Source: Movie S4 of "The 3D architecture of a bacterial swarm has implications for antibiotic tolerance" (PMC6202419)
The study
The authors let Serratia marcescens swarm over 0.5% agar plates and look at the thick, multilayered part of the colony, about 100–400 µm behind the advancing edge, where the colony is about 40 µm high. They divide this height into 15 levels, from level 1 at the agar to level 15 at the air, and ask how cells are placed and move at each height.

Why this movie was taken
Most of the tracking in the study follows rare fluorescent cells, about 1 in 1000; this movie shows the dense surrounding population instead. It is a single-panel phase contrast recording, viewed from the top, focused at levels 3–5 (roughly 5–13 µm above the agar). No fluorescent marker is shown. The strain is not named in the legend but appears to be wild type without antibiotic. Cells are rods of about 0.8 × 4 µm. The field is 100 × 100 µm, played in real time; no clock or scale bar is visible in the first and last frames. The black side bars are not part of the image.

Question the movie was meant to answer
How do the cells at this height in the colony move, individually and relative to their neighbours?

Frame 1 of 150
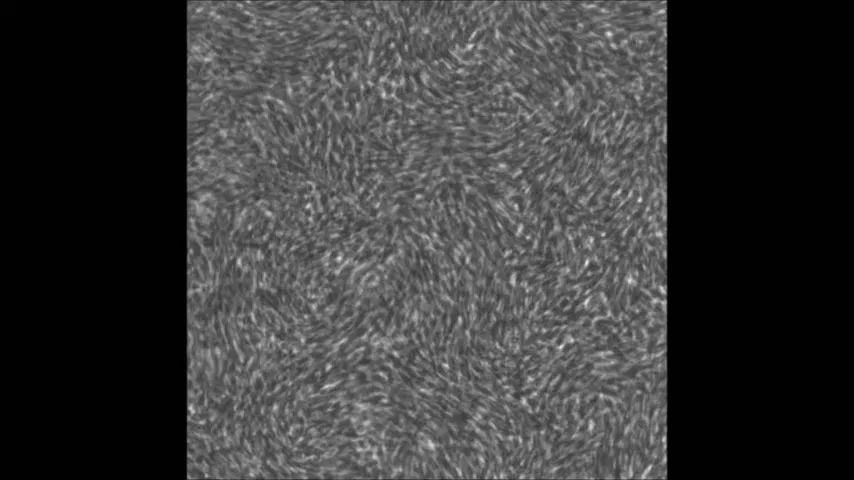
This Serratia marcescens swarm is a crowded, self-propelled population living in a thin film of fluid on soft agar. In swarms of this species, each rod is driven by rotating flagella spread over its body, while secreted surfactant lubricates the surface (PMC7298715). Packed rods align by bumping into one another, and their flagella stir the shared fluid, so neighbours can be carried along together. The plane filmed here lies low in a colony roughly three to eight times as tall, with swimming cells probably above and below. The experiment asks whether cells here travel independently, in coherent groups, or barely at all.

At this moment the cells fill the whole field without visible cell-free gaps. Neighbouring rods share an orientation over patches of roughly 10–20 µm, several cell lengths, and these patches bend into arcs or meet others at steep angles, so order is local and no single axis runs through the colony. Short, bright spots among the rods may be tilted or overlapping cells, since phase contrast also collects light from adjacent layers. Such curved alignment would fit swirling flow, but one frame shows the cells' axes, not their direction or speed.

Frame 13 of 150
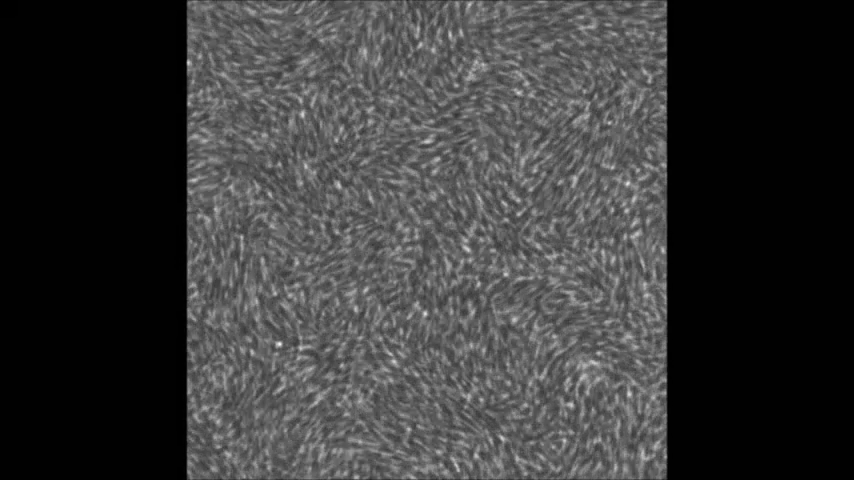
The cells at this height travel as coherent neighbourhoods and swirl: nearby rods move together at about 0.3 µm per movie frame, roughly one body length over this interval, while groups farther off move in other directions. In the close-up region, one group turns clockwise near its upper inner corner, and others turn anticlockwise along the outer side and below the lower edge. The layer is therefore neither jammed nor drifting as one sheet.

Meanwhile, rods that lay in mixed, roughly straight patches come to line up in a broad curved band and then bend around a tight arc about 10–20 µm across. This arc caps the lower vortex, whose cells rise on the outer side and sweep inward across it. Many rods in the arc lie steeply across that flow, so they are carried partly sideways.

Probably, flagellar thrust, steric alignment and the shared fluid together move each group; transport through the fluid would explain sideways travel better than each rod swimming along its own axis. Cells tilting or exchanging with adjacent layers could also alter the pattern.

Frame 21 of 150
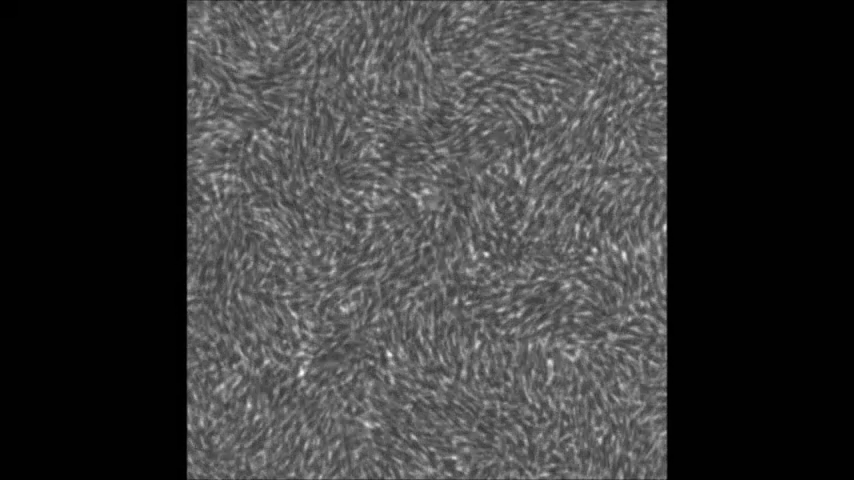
The cells lose the arc's alignment while the swirl beneath it keeps turning, so axis order here is less durable than the motion. In the close-up region, the rods that bent around the tight arc flatten and break up, leaving obliquely to horizontally aligned rods against a steep group. The anticlockwise vortex below continues throughout, and rods cross its upper side at nearly 0.4 µm per movie frame. Between it and the anticlockwise group along the outer side, a small clockwise vortex appears. Near that vortex, rods briefly point toward a common centre, clearest around frame 18, but they neither gather inward nor spread apart; they move around the centre.

Higher in the field, rods line up in an arch roughly 20–30 µm across, also within anticlockwise flow.

Probably, shear between neighbouring vortices destroys one alignment while turning rods toward the flow. In the fading arc, rods begin crossing the motion and end closer to it. The bright cluster at the arc's core shrinks, perhaps because tilted cells there lay flat or left the focal plane.

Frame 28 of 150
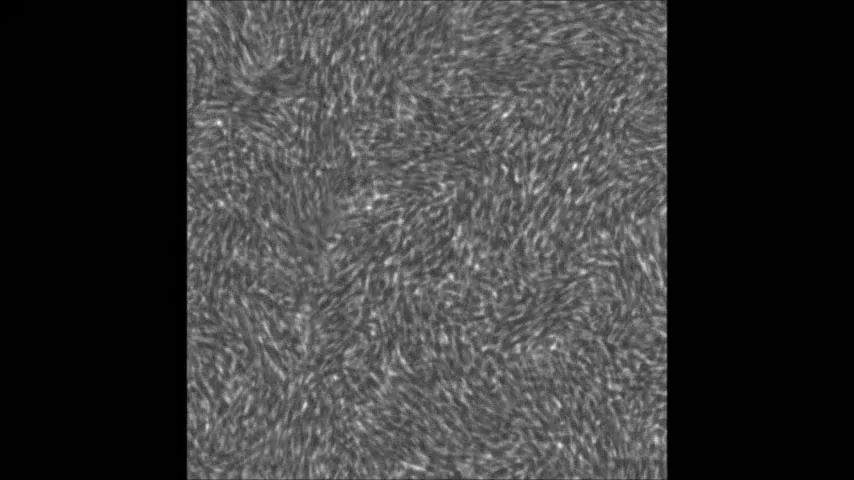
The cells keep remaking their alignment between counter-rotating vortices, and a bend persists even as the rods forming it reorient. In the close-up region, rods that lay almost flat and curved over into a broad arch turn to a steeper, oblique axis. They end as a fairly straight band about 25 µm long that bends sharply where it meets rods standing at a steep angle. One group turns anticlockwise on the band's outer upper side and another turns clockwise below it, while the band itself drifts only slowly. Higher up, the arch noted earlier opens into slanting rods continuous with the oblique patch beside it, which has kept its axis.

Probably, flagellar thrust and steric contact straighten the band, whereas opposed rotation on its flanks keeps its end bent. Below the close-up's lower edge, rods in the long-running anticlockwise vortex come to lie more nearly along its flow, as expected if the motion gradually turns them. Bright, short cells beneath the arch appear and fade, perhaps tilting through the focal plane. One movie frame in three repeats the one before, so apparent pauses are not cells stopping.

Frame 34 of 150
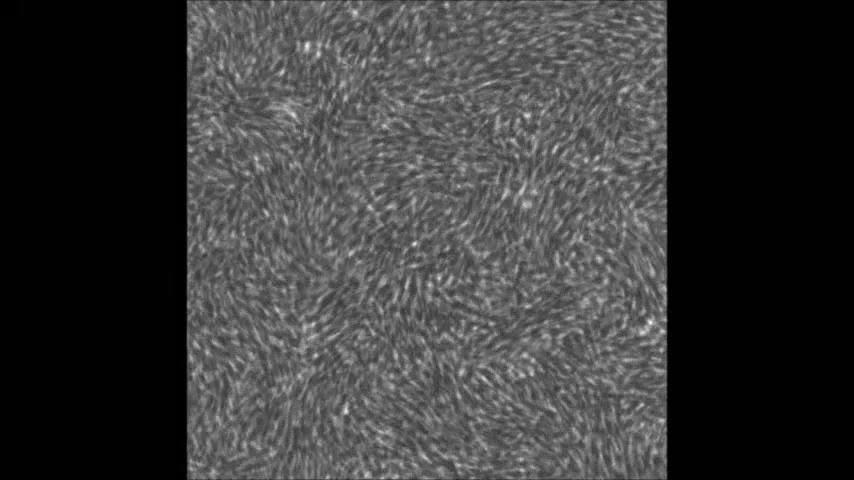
The cells lose order where two aligned groups meet, while the vortices around that junction keep turning. In the close-up region, rods linking the oblique band to its steep neighbours first bend over in a rounder, looser arc, then break into short, mixed orientations. The steep rods remain aligned along the outer side, and the oblique band also persists, lower down. The junction lies in an anticlockwise vortex beside these steep rods, with a clockwise one just below, so disordered axes do not mean disordered travel.

Nearer the middle of the field, nearly flat and slanting rods join into a broad arch about 30 µm across, its far limb continuous with the long-lived oblique patch. These rods stream obliquely upward toward the outer side at about 0.4 µm per movie frame, partly across their own axes.

Probably, flow between the opposed rotations shears the junction faster than steric contacts can realign its rods, whereas parallel neighbours inside each group reinforce one another. The short profiles could instead be cells tilting or arriving from adjacent layers.

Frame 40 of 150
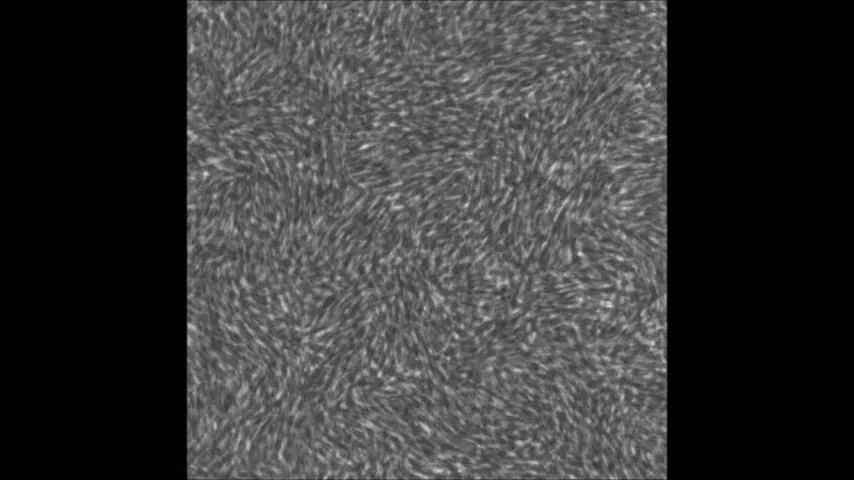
The cells restore order at the junction that had just lost it, and they do so inside a vortex that never stopped. In the close-up region, the mixed short rods line up in curved rows around a small core, with the steep outer rods forming one side, and the group turns anticlockwise about that core at roughly 0.25 µm per movie frame. The whorl then opens into a fan of nearly flat rods as the vortex lengthens: its upper cells move inward and its lower cells outward. The clockwise partner below fades by the end.

Meanwhile the long-lived steep, oblique group above extends downward until it meets the fan at a sharp angle, and the lower oblique band fragments. Near the top of the field, gently slanted rods keep their axis throughout.

Probably, the vortex turns disordered rods while steric contact and ordered neighbours hold them parallel, so rotation supplies the pattern in which axes are rebuilt. The curved rows were therefore more than rods bent passively around a boundary, although cells arriving from adjacent layers could contribute.

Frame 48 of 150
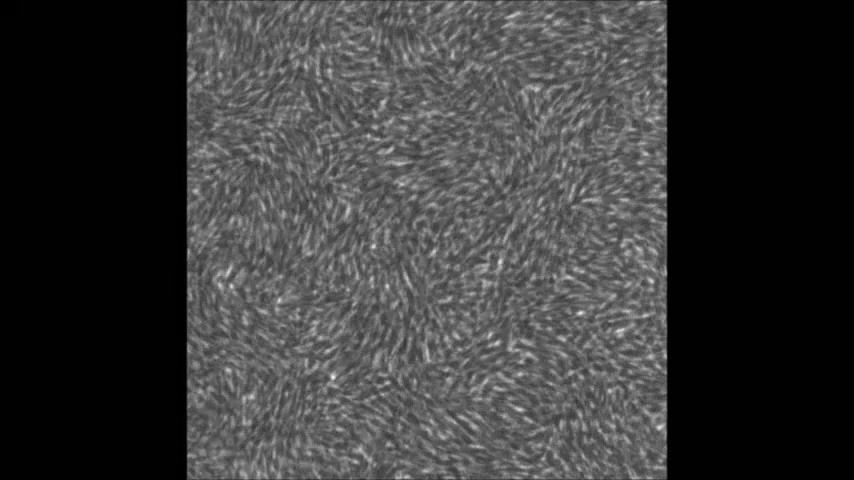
The cells organise into a larger curved neighbourhood around a weakly ordered core, but the core is swept along and does not turn like a vortex centre. In the close-up region, loosely steep rods on one side consolidate into a column about 20 µm long. Opposite them, the long-lived oblique group persists, and the nearly flat fan continues around the lower side, so the three partly enclose a region of short, mixed profiles. A small bright cluster within it lasts through most of the interval, then disperses. The enclosed cells move inward together at 0.3–0.35 µm per movie frame with no measurable rotation, whereas true rotation lies to either side: clockwise toward the upper inner part and weakening anticlockwise along the outer side.

Probably, flow between these vortices carries the core through, while steric contact reinforces the flanks. Rods can thus bend around a patch without circling it. The bright profiles may be cells tilting or changing height.

Higher up, gently slanted rods gain a steep-angled junction, while those nearest the top keep their axis, so turnover remains local.

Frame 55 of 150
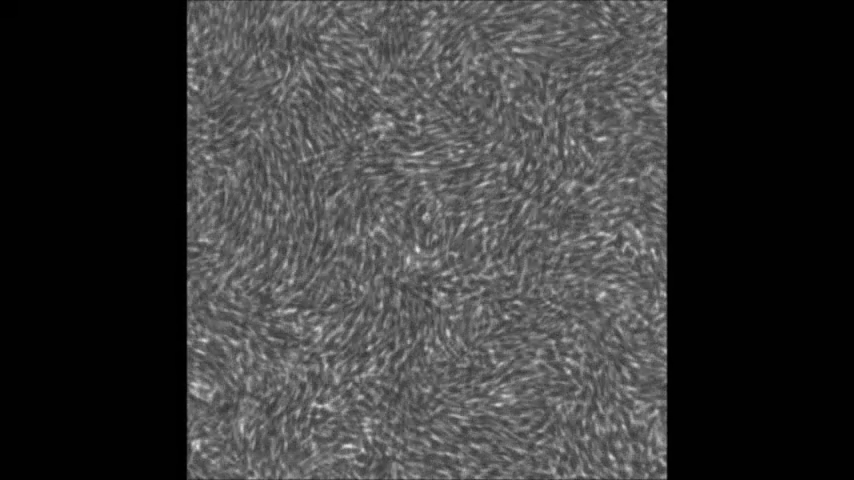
The cells display a true vortex in their axes as well as their motion. Near the close-up's lower edge, rods already bent into an arch extend it into nested, flattened arcs that nearly close into an oval about 25–30 µm across. These cells turn anticlockwise as a group at roughly 0.25 µm per movie frame, continuing rotation present there since the first frames. The oval stays recognisable for several frames, then opens as its upper rods straighten into a slanting fan, but the cells still circle. Steep rods beside it remain distinct, though their axis tilts.

Probably, this rotation and steric contact bend neighbours into parallel arcs, and shear against cells rising on the outer side pulls the oval open. Loss of the visible oval therefore does not mean loss of the vortex.

On the far side of the field, steep rods join into a gently curved column about 30 µm long and stream down it at about 0.3 µm per movie frame, nearly along their axes, between two counter-rotating groups. Nearly flat rods near the centre keep their axis.

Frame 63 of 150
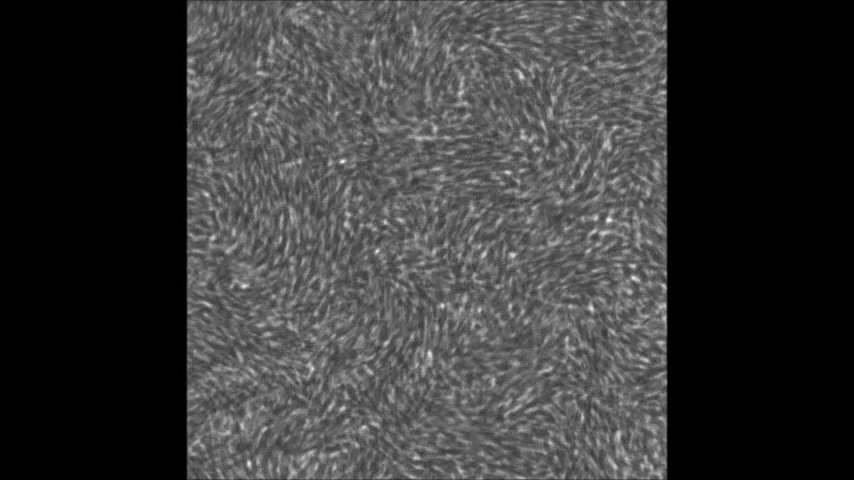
The cells sustain one aligned band in the shear between two vortices while the neighbourhoods around it reorganise. In the close-up region, the nearly flat rods noted earlier keep a gently slanted axis and end as a clearer band about 25–30 µm long and 15 µm deep. Above it, mixed and oblique rods turn steep, some bending into an arch at one end, so the two groups finally meet almost at right angles. Below it, the short, bright profiles disperse and slanting rods replace them.

The band's cells are not stationary, nor do they simply stream along it: they move inward as a group, at about 0.3 µm per movie frame and roughly 30–45° to their own axes. Cells turn clockwise above the band and anticlockwise below it, so both vortices push its rods the same way.

Probably, this shared flow carries the rods, while steric contact between parallel neighbours holds the axis as members pass through. Exchange between layers could also change the pattern inside. The far steep column survives with cells still streaming down it, so a lasting axis can accompany either lengthwise or oblique travel.

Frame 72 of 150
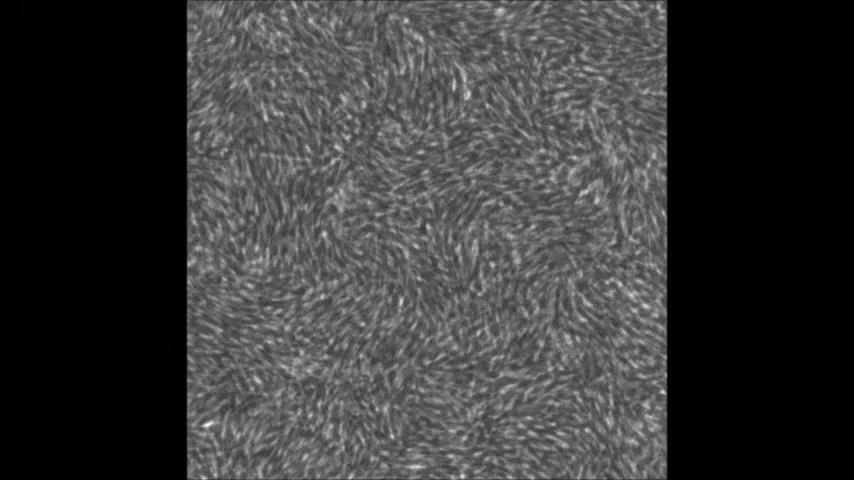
The cells bend the long-lived band as the flow across it strengthens into a fast lane between vortices, so even the more persistent alignments are temporary. In the close-up region, its nearly flat rods become slanted, and rods along its lower edge curve down at one end to meet a steep group, forming an arch by mid-interval. Below, flat and oblique rods reorganise more gradually into a second bend, roughly 20 µm across, whose rods splay into a steep fan by the end. Flat rods between the two bends keep their axis, while oblique rods toward the outer side give way to steep ones.

Meanwhile an anticlockwise vortex builds beneath the band and clockwise rotation persists above it. Between them cells surge upward and inward, speeding up from about 0.3 to 0.5 µm per movie frame and meeting the band's rods at about 50°.

Probably, this surge buckles the band. Dense suspensions of self-propelled rods are expected to lose straight alignment in this way (PMC4598630), although rods arriving from adjacent layers could contribute. Across the field, cells keep streaming down the steep column, so the bending is local.

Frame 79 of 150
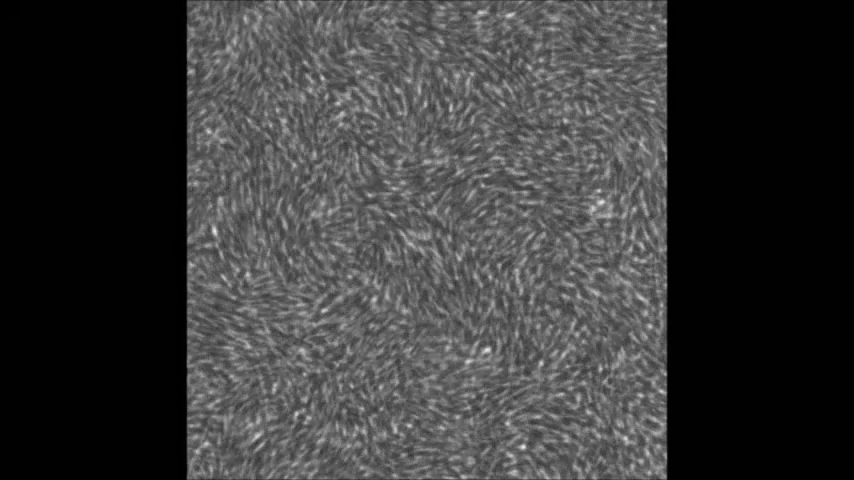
The cells dissolve one of the two bends that had just formed while keeping the other, as the fast lane between vortices strengthens. In the close-up region, the steep fan loosens first: by mid-interval its splayed rods have given way to oblique ones. The upper bend survives, ending as a broad arch roughly 25 µm across. Through the fan's former place, cells surge upward and inward at up to about 0.55 µm per movie frame, roughly twice the usual speed. They pass between the anticlockwise vortex on the inner side and a clockwise one that closes up on the outer side, under the arch.

Beneath the arch, slanting rods form a clearer band that steepens beside the fan's former place. Its cells drift inward, away from that place, so the band does not form by advancing into it; resident rods turning within the anticlockwise flow is likelier.

Probably, the lane pulls apart the fan, whose rods already diverge, while the arch's nearly parallel rods support one another. Exchange between layers could contribute. Steep rods along both sides of the field largely keep their axis, so turnover remains local.

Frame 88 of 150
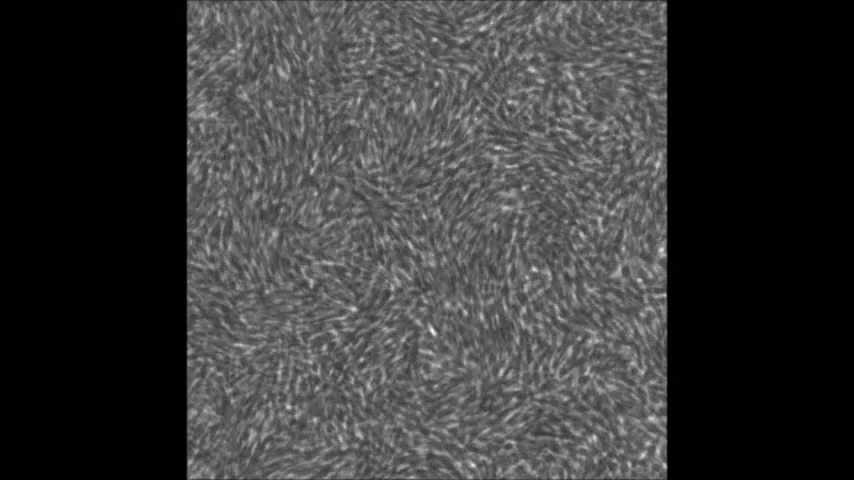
The cells circulate in a closed clockwise vortex under the arch while the oblique band beside it steepens into a column. In the close-up region, the arch persists as its limbs become more oblique, spanning about 30 µm, and the cells beneath it turn around a common centre at 0.3–0.35 µm per movie frame. The short, bright profiles that come and go without settling on an axis lie inside or close to this rotation. The slanting rods on the inner side steepen by mid-interval and end as a nearly upright group roughly 20–25 µm long, which itself drifts slowly. Between column and vortex, cells rise along a fast lane, while the flat rods lowest down give way to more oblique ones.

Probably, the rods at the vortex centre receive conflicting torques, so they circle without yet lining up along their circular path; tilting cells or cells crossing from adjacent layers could give the same short profiles. An open arch over a weakly ordered core can therefore hide a complete swirl. Flat and steep groups on the far side largely keep their axes, so turnover remains local.

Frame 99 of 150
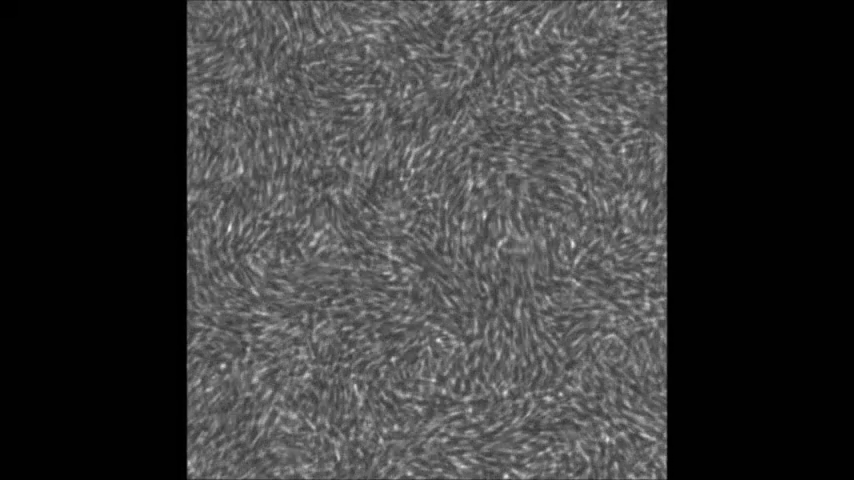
The cells extend the steep column and draw its flanks into a shared pattern while the clockwise vortex beside it keeps turning, so this neighbourhood gains order. In the close-up region, rods toward the middle of the field form an oblique band by mid-interval that curves smoothly into the column, which ends about 25–30 µm long. The short, mixed profiles between the column and outer rods largely give way late on to nearly flat rods, which meet it at a steep angle and then splay into a fan. The arch above persists as nested curves about 30 µm across, still open below.

The flat rods lie at the base of the vortex and travel inward toward the column at 0.35–0.45 µm per movie frame. Cells then rise beside the column's upper part, whereas cells lower in the column begin to drift outward, across their own axes.

Probably, the vortex brings the flat group against the column's outer flank, while steric contact gathers rods with similar axes on its inner side. Small angles thus heal by alignment whereas large ones persist as boundaries. Rods arriving from adjacent layers could also join.

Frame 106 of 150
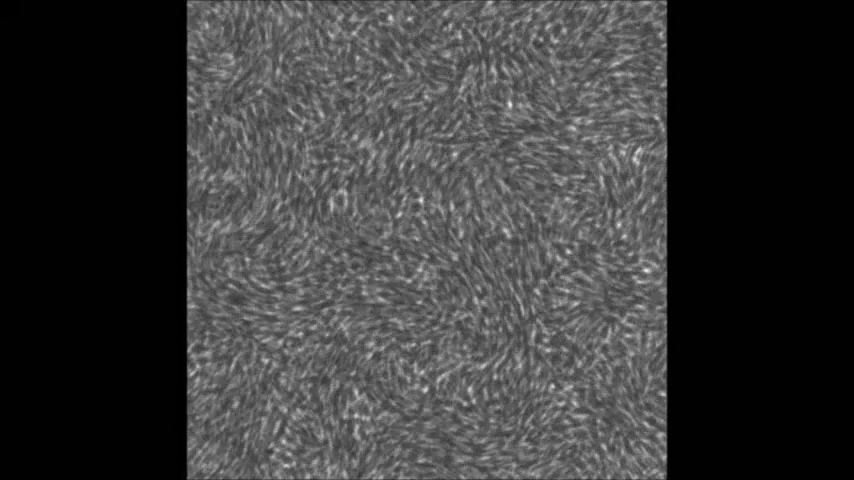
The cells open the long-lived arch and turn its column into a slanted band, while rods below the clockwise vortex splay into a radial patch. In the close-up region, the arch's inner limb loses its rounded join to the nearly flat rods above. Its rods and those of the column then share an oblique axis, ending as a band about 30 µm long that still steepens toward its lower end. On its outer flank, the flat rods spread progressively from a fan until, late on, their axes point toward a common centre across about 20 µm, a fuller version of the brief patch seen near frame 18.

The cells there neither converge nor diverge measurably: they move slowly, with almost no net inward travel. Just above them the vortex still turns clockwise, and its rods begin to lie along their circular path.

Probably, the radial patch forms in the slow zone between differently moving groups, where flow splays the rods without drawing them in. Cells escaping upward or downward are therefore not needed to explain it, although tilting remains possible. On the far side, nearly flat rods largely keep their axis, so turnover remains local.

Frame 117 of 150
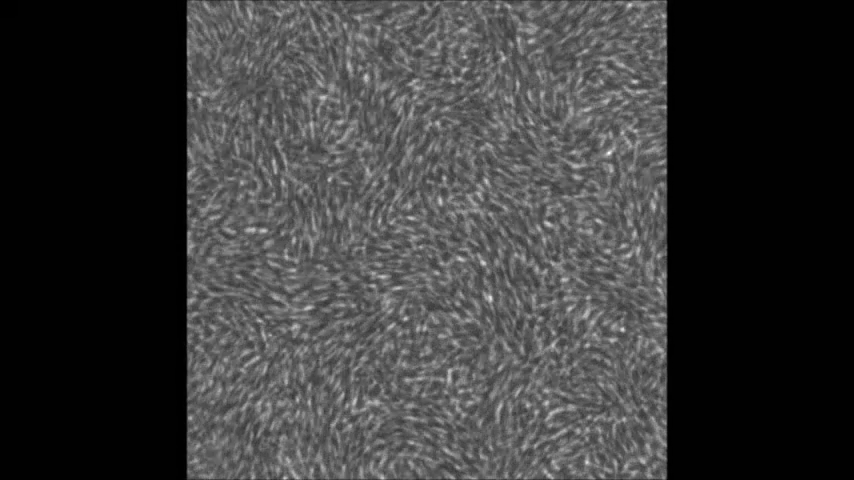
The cells of the clockwise vortex finally line up along their circular path, giving a compact whorl that is clearest midway and then loosens. In the close-up region, rods enclosed by flat neighbours above and steep ones toward the outer side bend into nested arcs about 15 µm across. The whorl sharpens until around frame 112 and is less closed by the end. Its cells turn clockwise about its centre throughout, slowing from nearly 0.3 to below 0.2 µm per movie frame. Above them, flat rods nearest the outer side tilt progressively and, late on, meet an oppositely slanted group in a V-shaped junction.

This is the same place where cells had been circling with mixed axes, so here motion preceded matching alignment. Probably, sustained rotation and steric contact turned the enclosed rods together; as the rotation weakens, the bordering groups shear the whorl open. Rods exchanged between layers could contribute.

The radial patch below loses its common centre, so that arrangement was brief, while the adjacent slanted band largely persists. Farther down, flat rods give way to a new nested arch.

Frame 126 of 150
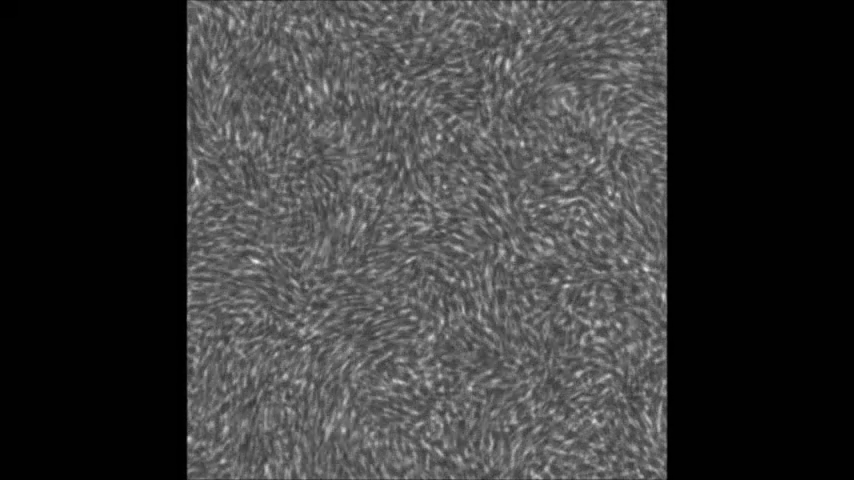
The cells swing an oblique band into a steep column and then join it to an arch, while a fan at the column's lower end forms and weakens. In the close-up region, rods in the band turn nearly upright by mid-interval over about 15–20 µm. Just beyond, neighbouring rods splay out from a common point, most clearly around frame 121 and less so afterwards. Cells on the fan's inner side stream downward at about 0.35 µm per movie frame without gathering at that point. Meanwhile, nearly flat rods on the column's inner side bend over into nested curves about 25 µm across, and slanting rods largely replace the short, mixed profiles beneath. Curved rods in the upper part are carried downward across their own axes and do not circle.

Probably, steric contact bends the flat rods into line with the column, while the downward stream splays rods where it meets slower cells. This radial pattern, like the earlier ones, shows no net inflow or outflow, so it gives no sign of vertical exchange.

Farther down, the recently formed nested arch breaks up, whereas steep, oblique rods beside it largely keep their axis.

